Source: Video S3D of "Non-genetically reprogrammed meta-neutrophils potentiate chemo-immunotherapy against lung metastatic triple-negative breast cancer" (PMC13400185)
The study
The authors treat isolated neutrophils with interferon gamma for 12 h ("ultra-NEs"), then load them with Abraxane, albumin-bound paclitaxel nanoparticles ("meta-NEs"), and test how these cells behave in mice.

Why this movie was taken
It belongs to a set of four intravital movies of infused cells in local veins, filmed with or without 4T1 tumour cell-conditioned medium (TCM), which stands in for a tumour environment. Here TCM was injected under the abdominal skin of a healthy female BALB/c mouse; 4 h later 1.1×10^7 meta-NEs were given intravenously, and about 2 h after that a subcutaneous vein near the injection site was imaged under anaesthesia. DiD (red) labels the neutrophils; FITC (green) labels the Abraxane; overlap of the two appears yellow. The paper does not explain the purple and grey signals. Single panel; no clock or scale bar visible; frame interval not stated.

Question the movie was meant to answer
How do the infused cells move in a vein near injected TCM, and where is the Abraxane signal relative to the cell signal?

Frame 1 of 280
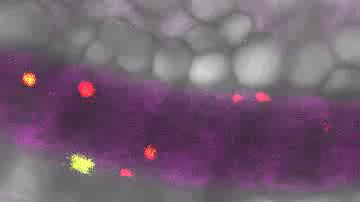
A subcutaneous vein runs through abdominal skin, bordered by round, closely packed cells that are probably adipocytes. The unexplained signal filling the vessel probably comes from a plasma or vessel label. In other inflamed venules, stimulated endothelium displays selectins that slow passing neutrophils into rolling. Chemokines then activate neutrophil integrins, which bind endothelial ICAM-1, so the cells arrest, crawl and may cross the wall. TCM injected about 6 h earlier could supply or induce such cues, and the movie asks whether the drug-loaded neutrophils respond by slowing at the wall and whether they keep their Abraxane.

About 2 h after infusion, meta-NEs are already present here: roughly eight labelled bodies are visible, several along or close to both margins of the vein and others apparently within the lumen. Their compact outlines suggest they are not streaming at full blood speed, but one frame cannot separate adhesion from rolling or slow drift, nor show that any cell has left the vessel.

Drug signal varies between cells. One large body at the margin away from the adipocytes carries strong FITC overlapping DiD, two others show partial overlap, and the rest are mainly DiD. Loading was therefore probably uneven, or some Abraxane has been lost, although focal depth also affects the ratio.

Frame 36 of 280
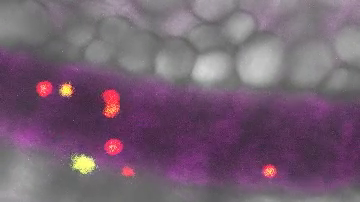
Most meta-NEs are now rolling along this vein, all in one direction, and they can be followed from frame to frame. The partly FITC-positive cell near the margin away from the adipocytes travels down that side at a fairly even pace, while others enter from upstream. Cells that look mid-lumen may therefore be rolling on the near or far vessel wall.

One body shows what they are resisting: a large, strongly FITC-positive one, elongated along the vein, is present at frame 32 only and is gone a frame later, so it was probably carried in fast flow. Slow blood flow is thus unlikely to explain the rollers' pace; in other venules such a pace comes from selectin bonds breaking and reforming under shear. A DiD-rich cell beside the far margin also seems to jump about three cell diameters between frames 35 and 36, as a cell briefly losing its tethers would.

One DiD-dominant cell near the adipocyte side slows almost to a stop, perhaps because integrins are engaging. A FITC-positive follower catches it, overlaps it, then lies beside it; direct adhesion between them is unproven. The large FITC-rich body and its small DiD neighbour stay fixed, consistent with arrest or an extravascular position. FITC continues to travel with DiD, so these moving cells are still carrying Abraxane.

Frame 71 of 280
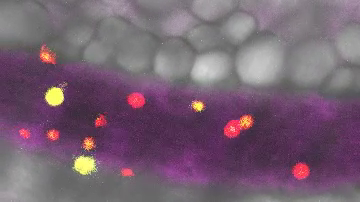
Meta-NEs keep rolling downstream, but the pause near the adipocyte side proves reversible. The DiD-dominant cell stays almost in place while its FITC-positive partner rolls on and another DiD-rich cell passes it. A small FITC-rich cell then creeps up and overlaps it, and by now both have moved on, the small one in a sudden jump ahead. The pause was therefore transient, probably a run of longer-lived tethers rather than lasting integrin arrest. Whether the collision helped free it is a guess.

Newly arrived cells move at different speeds. Two slow as they near the opposite margin, while an irregular, elongated cell creeps along the adipocyte-side wall far more slowly than its neighbours, probably held by stronger adhesion or beginning to crawl. The two fixed bodies remain in place. A DiD smear shows for one frame near the far margin, probably another cell in fast flow.

A strongly FITC-positive cell also rolls in, so a heavy Abraxane load does not prevent rolling. Faint specks entered the field ahead of it and drift more slowly until it catches them up, so they were not shed by it here; a cell fragment or a cell largely out of focus would fit.

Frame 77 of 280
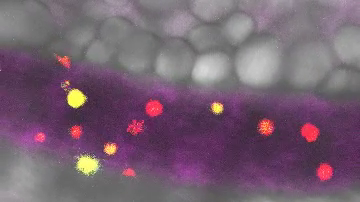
Another meta-NE passes at something near free-flow speed, again showing what the rolling cells are resisting. It appears once, at frame 75 in the upstream half of the vein, as a long DiD streak with FITC along its core, smeared because it crosses during the scan, and then it is gone. Slow flow therefore cannot easily explain its neighbours' pace, which supports wall tethering.

Tethering also looks intermittent. The DiD-dominant cell slips past its FITC-positive partner, surges downstream several times faster than the other rollers, then nearly halts, probably as bonds rupture and new ones form. The partner keeps its steady pace, so their contact was loose. The elongated cell at the adipocyte-side margin lingers, then advances at nearly its neighbours' pace, favouring stop-and-go rolling over crawling.

The specks, which had been drifting downstream, now hold position as the strongly FITC-positive cell rolls past them, so they too can be held; a wall-bound fragment or a cell mostly out of focus would fit.

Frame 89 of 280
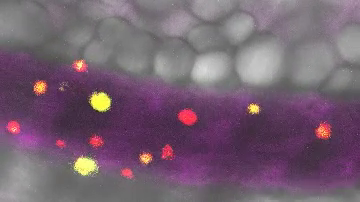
Wall tethering still governs transit here, and cells with similar drug signals can move quite differently. The strongly FITC-positive meta-NE starts almost stationary and gradually speeds up, ending with a displacement close to that of two DiD-rich cells beside and behind it. Farther downstream, a large DiD-dominant cell and a small FITC-rich cell also keep similar paces, faster than that upstream group. Local adhesion and flow, rather than Abraxane load, probably set speed.

The elongated cell at the adipocyte-side wall keeps advancing, and its irregular upstream-pointing end gives way to a compact outline. A trailing membrane tether that shortened or broke would fit, as would a turning cell. FITC becomes clearer within it, perhaps through rotation or depth. A dim DiD cell veers toward the opposite margin, possibly following the curved wall.

The leading DiD-dominant cell hesitates, moves on, then leaves in a final jump, consistent with tether release. New cells enter upstream, while the two bodies at the far margin stay fixed.

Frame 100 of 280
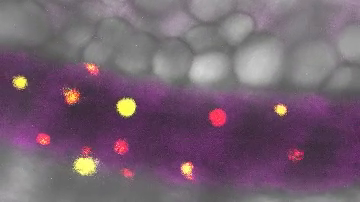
Rolling continues, and one meta-NE shows how easily its tethers fail and re-form. A DiD-dominant cell near the margin away from the adipocytes creeps forward, then a similar cell abruptly appears well downstream and resumes ordinary rolling. It is most likely the same cell, briefly released and recaptured; its dimmer, more diffuse signal could mean it re-tethered at another depth. The FITC-positive cell that was beside it keeps going, faster than most, and ends with a DiD-rich portion protruding from one side, so drug signal does not fill the whole cell outline.

The large FITC-rich roller slows, then speeds up, and a DiD-rich cell nearby likewise hesitates before advancing. The cell on the adipocyte-side wall is the slowest of the rollers and lies stretched along the wall, as shear on a more firmly held cell would produce.

Another cell rolls over the specks, which reappear behind it, supporting wall-bound material. Another FITC-rich cell enters; the two fixed bodies remain.

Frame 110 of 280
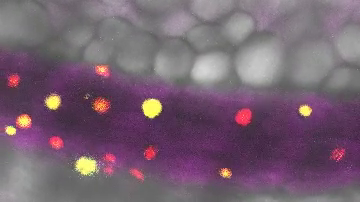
Holds at the far margin loosen slightly while rollers keep passing. The large FITC-rich body stays put, and a small DiD cell that has rolled in from upstream slides past its vessel-side flank and on downstream without being trapped. A second, dimmer DiD body then emerges from that body's downstream edge, perhaps a cell its bright signal had hidden. The small DiD neighbour farther along, fixed until now, inches forward by nearly its own width and stretches, so its hold is giving way but is still firmer than that of the rollers.

The specks linger as a roller leaves them, then drift downstream more slowly than it. They may be a weakly held fragment or a dim cell at another depth, not permanently bound debris.

Elsewhere rolling continues: the strongly FITC-positive cell and the DiD-rich cell ahead cover equal distances, again separating speed from drug signal. The cell with the protruding DiD portion becomes compact, probably by rotating. Three new meta-NEs enter with unequal FITC, so recruitment into rolling continues.

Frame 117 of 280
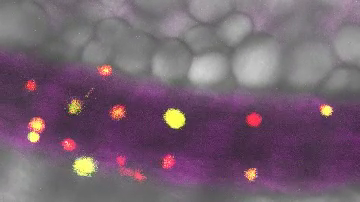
Rolling continues, with brief stops that differ from cell to cell. The DiD-rich meta-NE ahead of the strongly FITC-positive roller advances, stalls through most of the interval, then edges forward. The FITC-positive cell gains on it, so their matched pace was temporary. A stall under flow probably reflects a longer-lived bond cluster.

The small, newly entered FITC-rich cell catches a larger partner and slips along its flank while both keep moving, so contact does not stop either.

The stretched DiD cell at the far margin barely moves, and the dimmer one behind it elongates until their signals nearly join. Shear-drawn cells or membrane between them could explain this. The cell at the adipocyte-side wall also nearly halts.

The specks string out obliquely but stay in place, so last note's drift was not sustained; an anchored strand or fragment is plausible. An upstream FITC-rich cell dims abruptly in the last frame, more likely through depth or rotation than drug release.

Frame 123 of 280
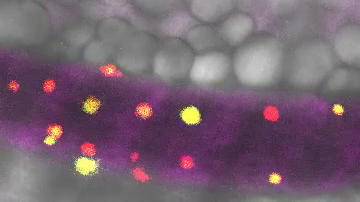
Brief holds continue to alternate with rolling, and one of the best-held meta-NEs now changes shape. At the adipocyte-side wall, a cell barely advances while a DiD-rich extension grows from its downstream end and its FITC stays mainly in the main body. Shear may be drawing out membrane, or the cell may be starting to spread and polarise; either way, the drug signal does not fill the extension.

At the far margin, the dim trailing material draws into the arrested DiD cell, making it more compact while its front stays put. The small DiD body behind separates and moves on, so any link between them was temporary. Tail retraction or an overlapping second cell could explain the merger.

The stalled DiD-rich cell and its strongly FITC-positive follower both start slowly, then accelerate, so the follower no longer gains. Another DiD body slides past the fixed FITC-rich one without stopping. The specks fade as a roller passes, so their persistence is now uncertain.

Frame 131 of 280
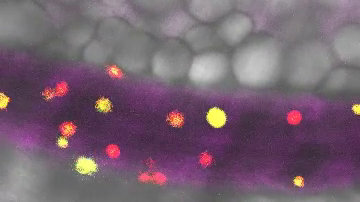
The grip of two of the most firmly held meta-NEs proves to be slow, stepwise movement. At the adipocyte-side wall, the cell body draws up to where its DiD-rich extension reached, leaving a compact outline. The front held while the rear advanced, which fits either an early crawling step or a rear tether giving way.

At the far margin, the arrested DiD cell elongates along the wall and pinches into two lobes, the front one moving farther. This makes two overlapping cells likelier than the tail retraction suggested last note, although one stretched cell remains possible. A small DiD body nearby drifts downstream and thins into grains, probably leaving focus or fragmenting.

Upstream, a faster roller catches a slower DiD-rich cell, while the DiD body beside the fixed FITC-rich one accelerates away. A moderately FITC-positive cell gains on the strongly positive roller, again without a clear link to drug load. Another FITC-rich cell enters.

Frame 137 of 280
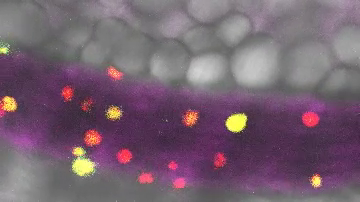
The two-lobed DiD body at the far margin proves to be two meta-NEs with different holds: the front cell slides downstream along the wall while the rear one stays almost in place, settling the single-cell-or-two question. The small DiD body beside them becomes compact and bright again as it moves ahead, so last note's suspected fragmentation was probably a focus change.

Upstream, the faster roller overlaps the slow DiD-rich cell, then a dimmer body abruptly appears ahead and slows. This is most likely the same cell, released and recaptured at another depth. The cell at the adipocyte-side wall hardly moves but stays stretched, which fits a firm hold without sustained crawling.

The strongly FITC-positive roller now outpaces its moderately positive follower, reversing their earlier order of speed. A small FITC-rich cell drifts up against the fixed FITC-rich body as its larger partner pulls away. At the adipocyte-side border upstream, a FITC-dominant body edges into view; whether it is an intravascular meta-NE, drug debris or another cell is unclear.

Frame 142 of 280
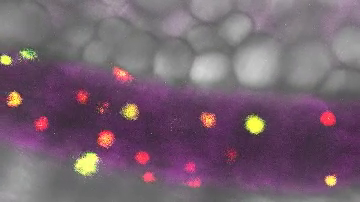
Meta-NEs keep rolling, and the FITC-dominant body at the upstream adipocyte-side border behaves like an intravascular one. It advances along the margin in uneven steps, covering at least as much distance as most rollers, so static extravascular debris is unlikely. Its DiD is sparse, so a poorly labelled cell or a drug-rich fragment both remain possible. A compact FITC-rich cell enters just behind it.

Upstream, a DiD-rich cell hidden beside a FITC-positive one surges ahead while its partner barely moves, another sign that neighbours release tethers independently. The strongly and moderately FITC-positive rollers now nearly match in pace. A DiD cell farther along slows and dims, probably by changing depth.

At the far margin, the rear of the recently separated pair moves only as far as the tissue itself shifts, so it is truly held, while its front partner rolls on. The cell at the adipocyte-side wall creeps slightly beyond that shift. The small FITC-rich cell merges visually with the fixed FITC-rich body; overlap is likelier than fusion or uptake.

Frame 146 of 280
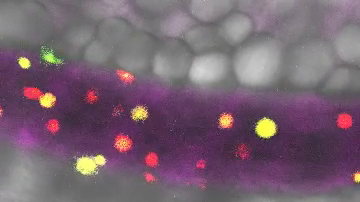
The overlap at the far margin resolves as bypass: the small FITC-rich meta-NE slides past the fixed FITC-rich body and emerges on its downstream side, still touching but distinct. Neither fusion nor uptake occurred, and the larger body stays held.

Faster movement continues beside this slow traffic. A DiD-dominant body, absent one frame earlier, abruptly appears behind a FITC-positive roller near the upstream end. Its stretched shape fits a cell smeared by rapid motion during the scan; one frame cannot show whether it has tethered. The roller itself covers about three times the distance of several neighbours.

The FITC-dominant body surges along the adipocyte-side wall, then slows and extends a tapered downstream end. Its DiD becomes even sparser, so its identity as an intact meta-NE remains unproven. The moderately FITC-positive roller gains on the strongly positive one, so their matched pace was brief.

At the far margin, the held DiD cell barely moves, while a neighbour downstream fades to specks, probably through depth; this does not establish extravasation.

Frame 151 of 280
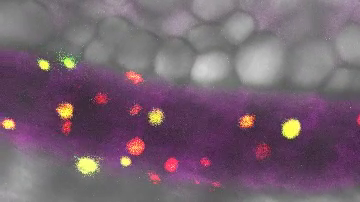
Rolling continues, and the FITC-rich meta-NE that bypassed the fixed body shows tether release clearly: it edges forward, pauses just downstream, then jumps away while the larger body stays held. Their contact therefore did not bind them together.

The DiD-dominant body that had appeared behind the FITC-positive roller is missing one frame later, so it most likely passed in fast flow without being caught, although the DiD rim on the roller means overlap cannot be excluded. That roller slows and comes to lie beside a smaller DiD cell, which narrows and dims, probably by changing depth.

At the adipocyte-side wall, the FITC-dominant body advances unevenly and ends with a compact core where DiD and FITC coincide, surrounded by scattered FITC. This makes an intact meta-NE likelier, perhaps rotating or coming into focus, though an overlapping second cell is possible. The strongly FITC-positive roller again outpaces the moderate one, so their order keeps switching without a fixed link to drug signal.

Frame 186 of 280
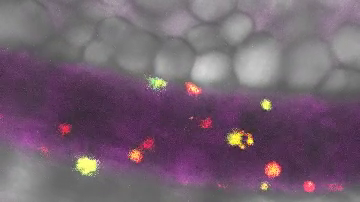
Even the better-held meta-NEs are now moving. The cell at the adipocyte-side wall advances several body lengths, and the DiD cell once held at the far margin creeps downstream and fades. Their grip was reversible, and slow rolling fits better than lasting integrin arrest; only the large FITC-rich body stays put.

At the adipocyte-side wall, a compact FITC-rich cell catches the FITC-dominant body, overlaps it for many frames, then a matching cell appears about seven cell diameters downstream between frames 175 and 176, probably released and recaptured. The body left behind is diffuse and FITC-dominant again, so its identity as an intact meta-NE remains unsettled. The small FITC-rich cell beyond the fixed body alternates near-stops with large jumps, typical of intermittent tethering. Several DiD-rich bodies flash past in single frames, some drawn into streaks (frames 159, 167, 170, 178), so untethered cells still pass beside the rollers.

Two FITC-positive rollers collide midvessel and keep moving; one shows FITC and DiD around a dark centre, perhaps drug excluded from the nucleus. The strongly and moderately FITC-positive rollers leave the field still carrying drug signal, while new arrivals are mostly DiD-dominant.

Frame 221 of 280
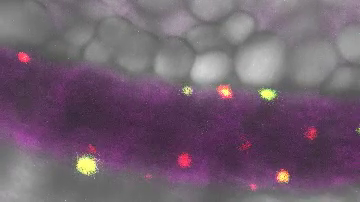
Tethered rolling persists, and side-by-side cells keep different grips on the wall. The FITC-dominant body catches the slow DiD-rich cell at the adipocyte-side wall, overlaps it briefly, then emerges ahead and covers more than three times its distance. Because it rolls independently and ends compact with FITC and DiD together, an intact meta-NE is now the likelier reading. A fainter FITC-rich speck follows along the same wall in uneven jumps, ending with a trace of DiD; it could be a small fragment or a cell partly out of focus.

The two FITC-positive rollers that collided separate, the front one moving faster. Its dark centre fills at once, but an unlabelled gap reopens off-centre and shifts position over the next few frames, as it would in a rolling cell turning over. The gap could be the nucleus or simply patchy label. Near the far side, a FITC-positive cell overtakes its DiD partner, which dims.

A DiD cell reaches the large FITC-rich body, which remains the only firmly held one. FITC still moves with DiD in most drug-positive cells, with no obvious release.

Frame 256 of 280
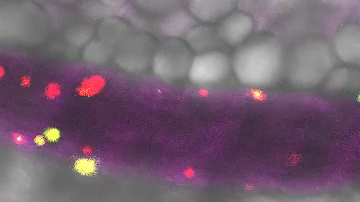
Meta-NEs keep arriving by rolling, and faster cells run into slower ones without either arresting. Along the adipocyte side, a large DiD-rich cell with patchy FITC enters, overtakes one DiD cell and catches a slower one ahead. The pair first looks two-lobed, then like one elongated body still moving downstream; overlap or loose contact is likelier than fusion. Fast passage continues beside them: a DiD streak several cell diameters long crosses upstream in frame 247 only.

Near the opposite margin, a heavily FITC-positive cell rolls in. Behind it, a small FITC-rich cell slips past a DiD partner and reaches its flank. The DiD cell last seen beside the fixed FITC-rich body slides past and continues, and another then takes its place; the fixed body stays held, so contact with it does not trap rollers.

At the adipocyte-side wall, the fainter FITC speck overtakes the slow cell: it overlaps it, shows for one frame between it and the FITC-dominant cell ahead, then is lost at that cell, probably hidden by it; its loss does not establish drug release. The FITC-dominant cell almost stalls, then accelerates to the edge of view, covering nearly three times the distance of the slow cell behind it, probably through easier tether turnover.

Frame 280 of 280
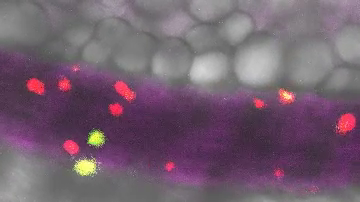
Intermittent tethering still carries these meta-NEs to the movie's end, with the clearest release yet. The large DiD-rich cell with patchy FITC leaves the slow cell it had overlapped, covers about six cell diameters between frames 258 and 259 and about three more in the next, then almost stops before rolling on past the slow cell at the adipocyte-side wall. Its unusual size and label pattern make release, fast flow and recapture of one cell very likely, and rule out fusion. Behind it, two DiD cells overlap for many frames before one apparently slips ahead onto the cell it left, and a newly entering pair also separates.

A long streak of DiD with FITC crosses upstream in frame 271 only, so fast-passing cells carry drug too. Twice, a labelled body shows for one frame in the tissue beyond the adipocytes, probably in a neighbouring small vessel.

The heavily FITC-positive cell passes the fixed FITC-rich body at a fairly even pace with its drug signal intact. Its small FITC-rich companion fades at that body; grains later appear on the downstream side, so passage out of focus, hiding or breakup remain open.

That body alone stays held throughout, whether arrested or extravascular. No cell is clearly seen crossing the wall, and this movie alone cannot attribute the rolling to TCM.

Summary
Meta-NEs move down this vein mainly by intermittent wall tethering. Cells already near the wall in frame 1 prove by frame 36 to be rolling in one direction, slowly enough to follow individually. Other labelled bodies cross in a single frame, some as long streaks (frames 32, 75, 146, 167, 170, 247, 271), probably cells in fast flow, and show how strongly the rollers are slowed. In other venules, selectin bonds that break and re-form produce such motion, while integrins hold cells firmly; neither was labelled here.

Holds are mostly temporary. The cell at the adipocyte-side wall creeps and stretches (frames 89–137), then moves several body lengths by frame 186. A small DiD cell at the far margin stays fixed for about 100 frames, then starts to slide. Neighbours pass or separate (frames 137–151), and release with recapture is clearest at frames 258–260. One large FITC-rich body stays fixed throughout. New cells keep arriving, with very unequal drug signal. Frame interval is unknown, so speeds cannot be given.

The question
The movie answers this largely. Motion is clear: most of the labelled cells that can be followed roll along the vein with pauses and occasional jumps (frames 36–280), others pass fast, few hold for long, and none is clearly seen crossing the wall. Where FITC is present, it mostly overlaps DiD and travels with it, as the strongly FITC-positive roller shows from frame 56 until it leaves by frame 186. Many cells show little FITC, however, and one body was FITC-dominant for long periods (frames 137–221). No obvious release occurs, but overlap cannot prove that intact drug is inside cells.

This movie alone cannot attribute rolling to TCM. In two companion movies of the set, one with DiD/FITC cells, labelled bodies are rare and almost never last beyond one frame; the third shows DiD cells rolling much as here. If those two are the no-TCM controls, which their files do not state, the comparison supports an effect of TCM, although vessel width, flow and frame interval may differ too.

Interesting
1. Cells stall, jump and resume rolling (frames 35–36, 91–92, 175–176, 258–260). This could reflect clustered tethers failing and re-forming. In flow chambers, one breaking tether gives a rolling neutrophil a short forward microjump (PMC4928115); the longest jumps here, six or more cell diameters, fit full release and recapture better. Stop-and-go motion is well supported; identity across a jump is strong only for the large cell at frames 258–260. Faster imaging with P-selectin, E-selectin or integrin blockade, plus measured flow, would test it.

2. One large FITC-rich body never leaves the far margin, while other cells slide past it (frames 1–280). It could be an arrested meta-NE or an extravascular one, or a resident phagocyte that took up labelled material. Its immobility is certain, its identity is not. Z-stacks with endothelial and macrophage markers, and unlabelled host neutrophils, would separate these.

3. FITC and DiD are not always matched: a DiD-rich extension contained little FITC (frame 123), a rolling body was FITC-dominant, and late arrivals were mostly DiD-dominant (frames 186, 280). Uneven loading, drug loss or fragments could explain this, as could focus. Confidence is moderate for the mismatch and low for its cause. Cell-by-cell flow cytometry before infusion and from later blood, with direct paclitaxel measurement, would help.

